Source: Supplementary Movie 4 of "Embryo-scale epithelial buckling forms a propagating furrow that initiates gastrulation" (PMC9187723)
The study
The authors combine whole-embryo light-sheet imaging, laser manipulation and 3D computer modelling to study the mechanics of early Drosophila gastrulation, when the prospective mesoderm on the ventral side of the single-layered epithelium folds.

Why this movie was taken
To look at the tissue in 3D rather than in a single cross-section. A wild-type embryo, held in a soft gel cylinder, was imaged by multi-view light-sheet microscopy (MuVi SPIM), and the views were fused into one isotropic volume and re-cut digitally. Top: section along the sagittal plane. Bottom row: nine cross-sections at different anterior-posterior positions. Greyscale signal is a fluorescent membrane label, probably Gap43::mCherry (the movie's legend does not name it). Panels carry no orientation labels. The printed clock is in minutes, from -10.35 to 9.00, about 0.45 min per frame if evenly spaced; time 0 is a staging reference used to align embryos. Scale bar 100 µm.

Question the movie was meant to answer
How does the shape of the epithelium change over time in the lengthwise section and in cross-sections at different positions along the embryo?

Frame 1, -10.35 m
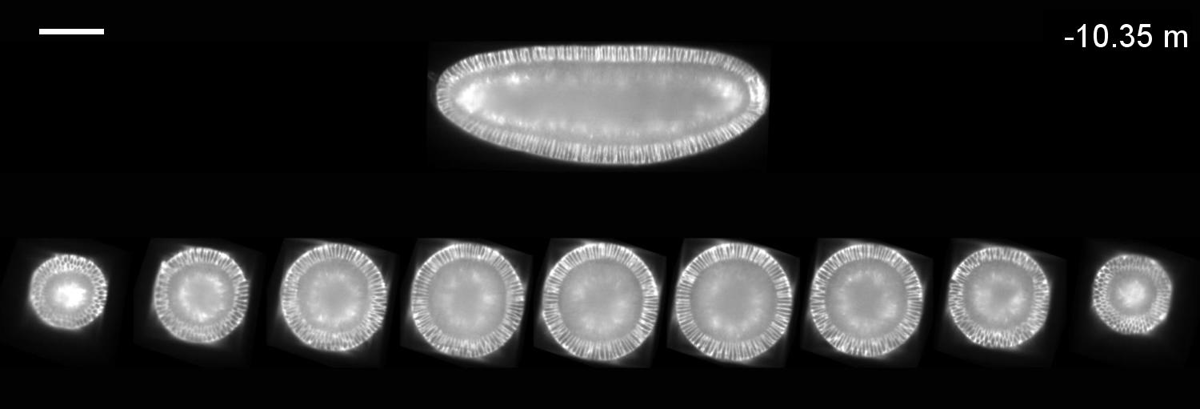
The embryo is a single layer of roughly 6,000 columnar cells wrapped around a yolk-filled interior, all enclosed by a stiff vitelline membrane. The cells form during cellularization, when plasma membrane grows inward between the nuclei of the syncytium. From other work, a ventral strip expressing Twist and Snail then becomes mesoderm. Its cells accumulate apical myosin II, constrict their outer faces and lengthen, and the sheet folds inward along a furrow. Because the cells are mechanically linked over a long, curved egg, forces along the length may matter as much as those around the circumference. A single cross-section cannot show this, hence the paired views.

At this point the epithelium is still unfolded and probably finishing cellularization. The labelled lateral membranes stand as close-packed, parallel partitions, with a paler band of apparently membrane-poor cytoplasm between their inner ends and the yolk. In mid-trunk the partitions are about 22–25 µm deep on the flatter side and about 28 µm on the more convex side. That side is probably ventral, as is typical of the fly egg, and the difference is probably a small head start in cellularization rather than mesoderm folding, since all nine outer contours are still nearly circular. Which end is anterior remains unclear.

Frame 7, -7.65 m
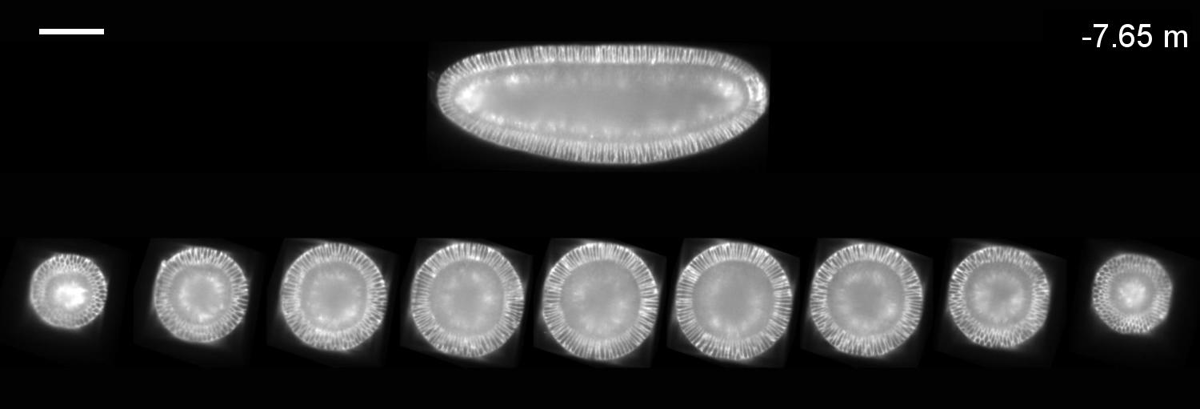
The epithelium is still deepening its cells before any folding, consistent with the last, fast phase of cellularization. In the mid-trunk section the bright membrane ring has thickened inward by roughly 3 µm in 2.7 minutes, a small gain that builds gradually, while the outer outline stays put and the yolk-filled core narrows slightly. Growth at the basal side, with the apical surface held against the vitelline membrane, fits furrow tips advancing toward the yolk. In other work this advance is fed by membrane delivery and guided by an actomyosin network at the furrow front, and it reaches about 1 µm/min late on, similar to the rate here.

The thickening runs around the ring rather than favouring one sector, so it is probably not the ventral-specific lengthening of mesoderm. The surface shows no flattening or indentation along the sagittal section or in any cross-section. Myosin is unlabelled, so early apical recruitment could be under way unseen.

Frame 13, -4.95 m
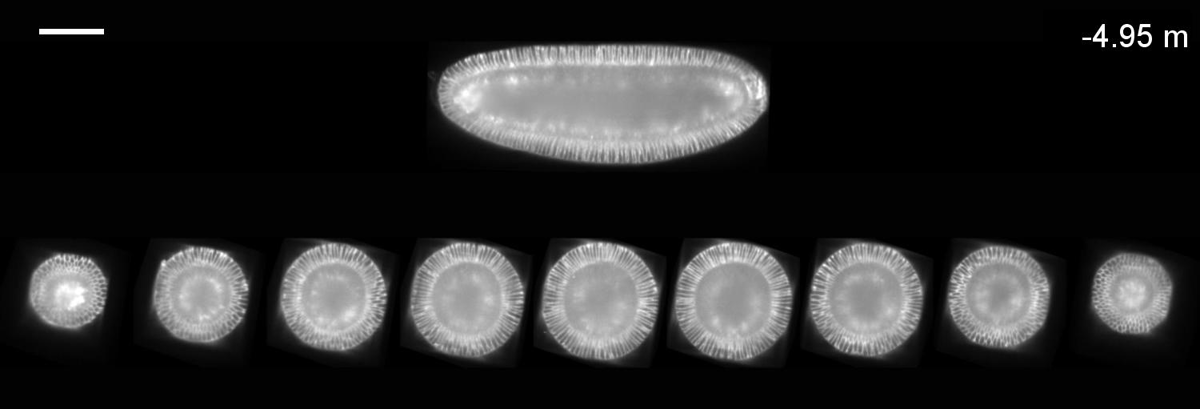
The epithelium is still lengthening its cells inward all the way around, so the process looks like late cellularization continuing rather than the start of folding. In the mid-trunk section the yolk-filled core shrinks steadily while the outer outline holds. The partitions gain roughly 3–4 µm in 2.7 minutes, to about 30 µm, at a pace similar to or slightly faster than before. Insertion of new lateral membrane at the basal side would produce this. Displaced yolk and cytoplasm are probably being taken up into the growing cells, since the egg's volume is confined by the vitelline membrane.

No section shows a flattened or indented ventral sector, so constriction by the presumptive mesoderm has not yet produced a resolvable shape change, and weak or uncoordinated early myosin pulses would be missed here. At one pole, slightly toward the flatter side, bright membrane interrupts the regular columns. This may be the pole cells, which would make that end posterior, but the resolution leaves it unproven.

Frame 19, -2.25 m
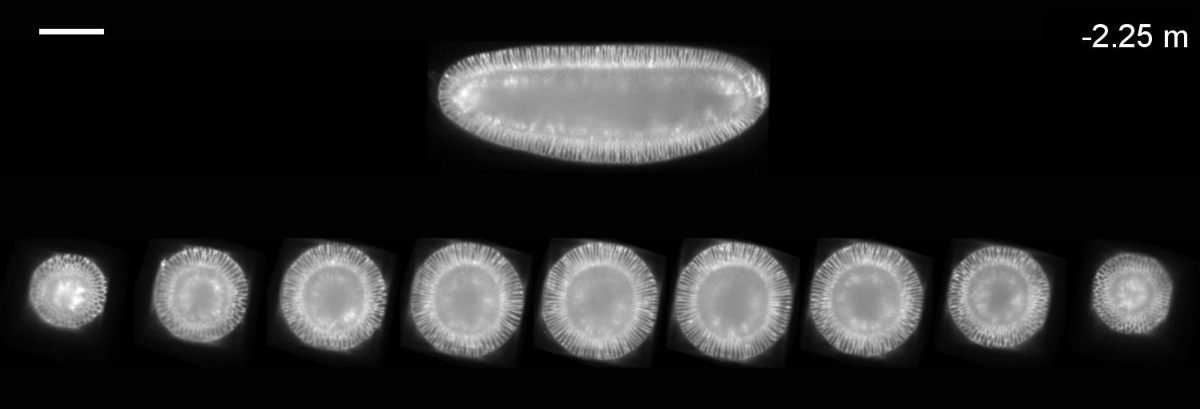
The epithelium is still growing its lateral membranes inward at full pace, so cellularization is not yet ending, and there is no fold. In the mid-trunk sections the dorsal partitions reach about 35–36 µm, a gain of 4–5 µm since the last note. At about 1.7 µm/min this is as fast as before or slightly faster, and the side walls deepen at a similar pace. A dense membrane band now lines the inner ends of the dorsal cells, and the yolk core keeps shrinking as the advancing front takes in the cytoplasm outside it. In other work the furrow tips finally pinch the cells nearly closed from the yolk. That basal closure is not resolved here.

The outer contour stays smooth and rounded in every section, and the presumed ventral side keeps its convex curve along the sagittal cut. Mesodermal tension, if already rising, has not yet bent the intact, curved sheet against its enclosed yolk. Apical myosin could be assembling without visible shape change. The possible pole cells remain at the end of the egg, and the surface above them is unchanged, so posterior midgut invagination is not evident either.

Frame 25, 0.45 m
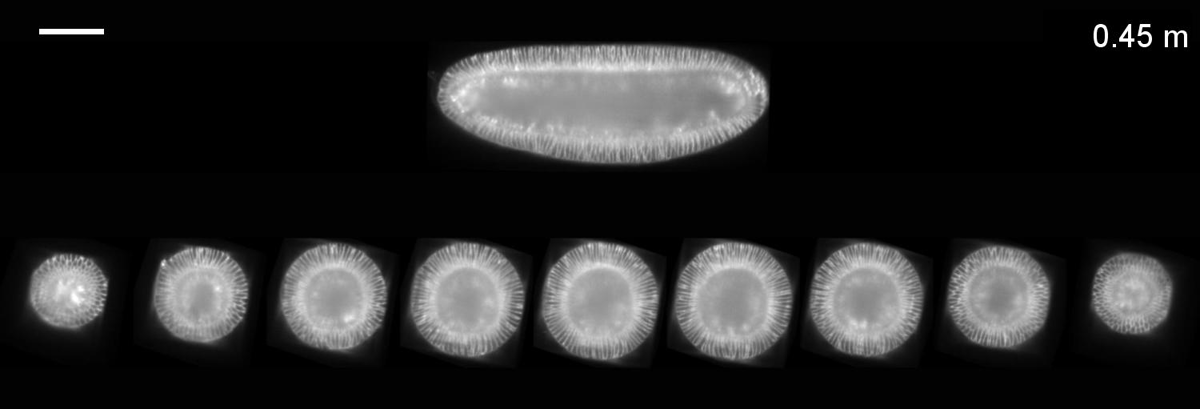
The epithelium keeps deepening by cellularization and has not folded. In mid-trunk the dorsal cells lengthen from about 35–36 to 38–40 µm by 0.45 min, nearly as fast as in the previous interval, and the dense membrane band at their inner ends becomes the brightest structure in the section. The side walls gain less, about 2 µm, so growth there may be slowing first. The band at the inner ends of the presumed ventral cells also moves inward by about 4 µm, so basal growth continues on both sides.

The ventral membranes look a little less evenly spaced than before, which could be early, uncoordinated apical constriction: in other work, pulses of apical actomyosin shrink some mesodermal apices while neighbours stretch. The evidence is weak, because their spacing is no more irregular than that of the dorsal membranes and both sets still stand parallel to one another. Cells shifting across the section plane could look the same, and myosin is unlabelled.

The outer contour remains convex along the sagittal section, without a clear ventral flattening or furrow, so any contraction has not yet bent the sheet. The possible pole cells remain at the end of the egg.

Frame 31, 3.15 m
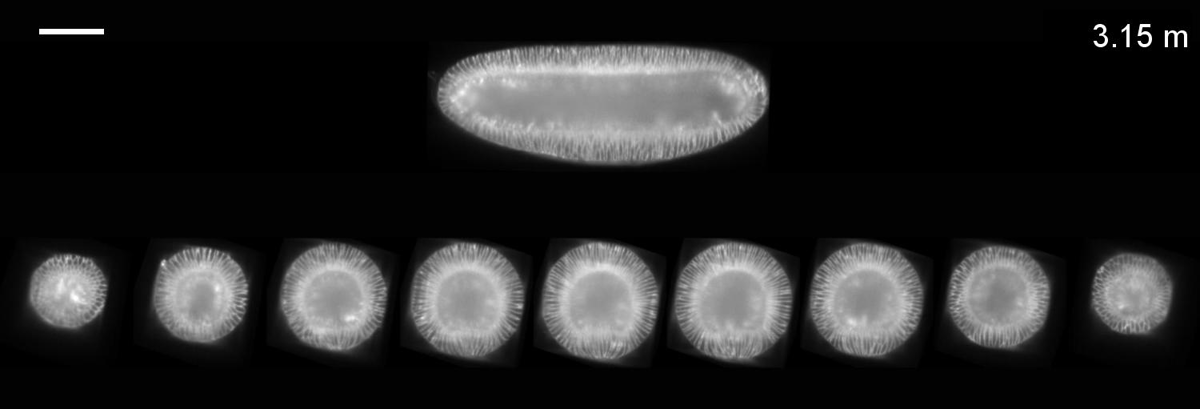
The ventral cells are lengthening much faster than the rest, the first clear sign that this sector is behaving as mesoderm, though it has not folded inward. Between 0.45 and 3.15 min the dense band at their inner ends moves from about 35 to about 47 µm below the surface, and the partitions that can be traced deepen by about 5 µm or more. Dorsal cells gain only about 3–4 µm, still finishing their growth. In the mid-trunk cross-sections the ventral layer becomes visibly thicker and pushes into the yolk, and by 3.15 min its membranes begin to fan toward the outer midline.

This is what cells of nearly fixed volume do when their outer faces shrink. In other work, the first phase of ventral furrow formation combines apical constriction with lengthening while the apices stay close to the surface (PMC8896829). Along the sagittal section the outer ends of the ventral membranes lose contrast and blur into a hazy band beneath the surface, which fits crowding of narrowed apices, while dorsal columns keep theirs. Cells drifting through the plane could add to the blur but would not thicken the layer in several cross-sections at once.

Apical actomyosin is the likely cause but is unlabelled. No furrow appears in either view, the ventral surface has barely flattened, and the possible pole cells have not clearly moved dorsally.

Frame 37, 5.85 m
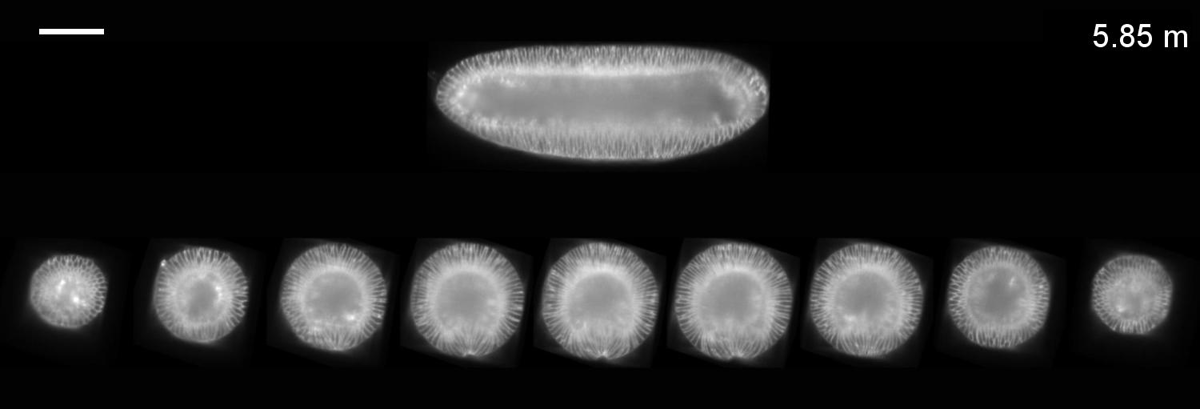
The mesoderm is now bending inward, confirming the lower side as ventral. Its lengthened cells converge on the midline, with a bright midline focus by about 4.5 min, and by 5.40–5.85 min a small notch marks the start of the ventral furrow in the three central trunk cross-sections. Sections toward both ends have no clear notch, so the fold becomes visible first in mid-trunk, where the ventral side bulges most.

Along the sagittal cut, the ventral apices retreat about 3–5 µm over the most convex stretch and hardly at all toward the ends, so the curve begins to flatten over a long distance rather than forming a local pit. Linked apical actomyosin probably pulls on this curved sheet like a tightening cord: tension along the length, as well as around the circumference, would press the most bulging apices toward the yolk. In other work, tension in the mesoderm is highest along the embryo's length (PMC7054018). The movie shows shape, not tension, so each contribution is a guess.

The ventral layer stays clearly thicker than before, and its membranes form a fan of narrow-topped cells reaching into the yolk. Dorsal cells stay regular and gain only another 1–3 µm, nearing about 46 µm. The possible pole cells have not clearly moved.

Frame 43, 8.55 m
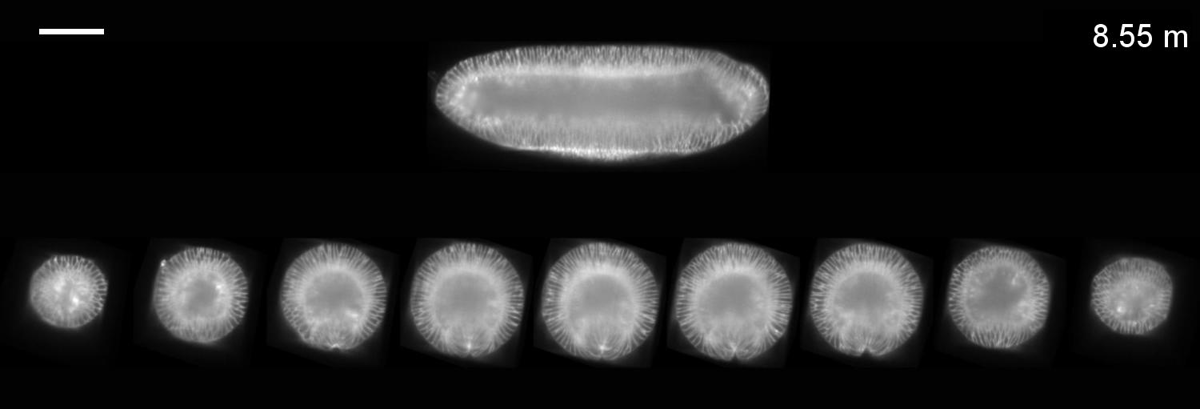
The mesoderm is folding inward faster, turning the shallow notch into a true ventral furrow. Along the midline, the constricted apices move inward at about 2 µm/min until 7.65 min and then at about 5 µm/min. By 8.55 min, in the central cross-sections, they form a bright midline point roughly 15–20 µm above the flanking surface, toward the yolk. Membranes on either side fan toward it, suggesting wedge-shaped cells. The notch spreads along the trunk, reaching the next section toward the blunter, possible pole-cell end by about 7.65 min and its counterpart toward the other end by about 8.5 min, while sections nearest the ends stay rounded.

Along the midline, the apices draw into a nearly straight, bright line, most clearly after 7.65 min. This is more marked than the earlier flattening and fits a contractile sheet shortening its curved path under lengthwise tension, though the movie does not measure force. The order in which the notches appear fits too, since the most convex stretch has farthest to travel to reach a straight line. The hazy bulge emerging outside this line is probably the furrow's lateral lips entering the section, not mesoderm moving outward.

About a tenth of the egg's length from the possible pole-cell end, the dorsal surface flattens and dips by about 4 µm from roughly 6.75 min, and the yolk bulges toward it. This is probably early posterior midgut movement, making that end posterior. In other work, the endoderm invaginates after the mesoderm begins to (PMC7054018).

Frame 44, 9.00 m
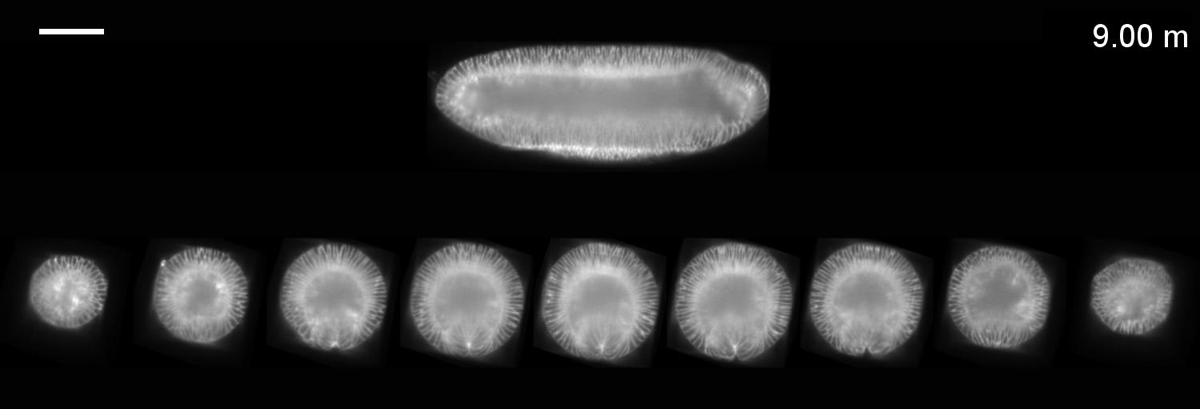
The mesoderm keeps invaginating, and the movie ends with a furrow about 20 µm deep but not yet internalized. Along the midline, the bright line of constricted apices moves inward by roughly another 2–3 µm in 0.45 min while the dorsal tissue holds still. A single step this small supports continued inward movement but not a precise speed.

The neighbouring tissue outside that line now shows over a longer stretch, with separate membranes resolved, while its outer edge stays put. This supports the reading of furrow lips resting against the vitelline membrane as the midline sinks between them. In two central cross-sections the lips nearly meet beneath the sunken midline point, while farther toward the presumed posterior the furrow still opens as a notch. Sections nearest the poles stay rounded. The ventral cells remain a tall fan reaching into the yolk. Their basal ends are too diffuse to tell whether they have begun to shorten, as they do in the later, rapid phase described in other work (PMC8896829).

The apical line is nearly straight along the trunk, bulging by only a few microns where the ventral surface once bulged by about 15, as lengthwise tension would predict, though geometry alone cannot separate this from circumferential pulling. The posterior dorsal dip persists with little change.

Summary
The embryo first builds a tall epithelium, then lengthens and bends its ventral strip inward. From -10.35 to 0.45 min, cells all around the yolk deepened basally while the outer contour held, dorsal ones from about 24 to 40 µm, consistent with late cellularization supplying lateral membrane. Dorsal cells kept growing, more slowly, to about 46 µm by 5 min. From about 0.45 to 3.15 min the ventral cells lengthened much faster than the rest, the inner band of that layer moving from about 35 to 47 µm below the surface, probably because their apices were constricting. Ventral flattening built from about 4 min, and by 5.40–5.85 min mid-trunk sections had a midline notch. The furrow then accelerated, reaching about 15–20 µm by 8.55 min and about 20 µm by 9.00. Meanwhile the midline apices straightened along the trunk as flanking tissue stayed near the vitelline membrane.

In other work, Twist- and Snail-dependent apical actomyosin, coupled through adherens junctions, drives this folding, in a lengthening phase followed by rapid internalization (PMC8896829). Neither myosin nor force was visible here. A posterior dorsal dip, growing from about 6.75 min, probably marks early posterior midgut movement.

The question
The movie answers the shape question clearly for the onset of folding, but not for its completion. Cross-sections keep nearly circular outlines through about 3 min, although the ventral layer thickens inside them from about 0.45 min. The ventral midline then flattens and notches in mid-trunk (5.40–5.85 min), next toward the presumed posterior (by 7.65) and then toward the anterior (by about 8.5). By 9.00 min the furrow spans most trunk sections, while those nearest the poles remain rounded. Lengthwise, the ventral midline bulges by about 15 µm over the middle half of the egg until about 4 min, has only begun to flatten by 5.85, and by 9.00 bulges by just a few microns inside the furrow lips. The fold is therefore a long trough that flattens the embryo's curvature. This fits lengthwise tension, but shape alone cannot separate it from circumferential pulling.

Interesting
1. The furrow appears in sequence along the trunk, earliest where the egg bulges most. Midline apices pulled onto a straight line would have farthest to travel there, but staggered constriction could give the same order. The order is fairly clear, its cause is not; tracking apical area and myosin along the whole midline, or changing the egg's curvature, would test it.

2. The posterior dorsal surface dips while the ventral furrow deepens. The posterior midgut probably folds under its own contractility, but pressure or pulling from the mesoderm could help. The dip is fairly clear, its cause is not; blocking contractility optogenetically in either region separately would test coupling.

3. Bright patches around the yolk edge, strong at -10.35 min, become sparse along the trunk by 5.85–9.00 min. They lay in the path of the advancing cell bases, so they could be internal membrane used for cell growth, or yolk-associated material covered or pushed aside. Confidence is low, since the label also dims overall; photoconverting the patches and imaging vesicle markers would distinguish these.

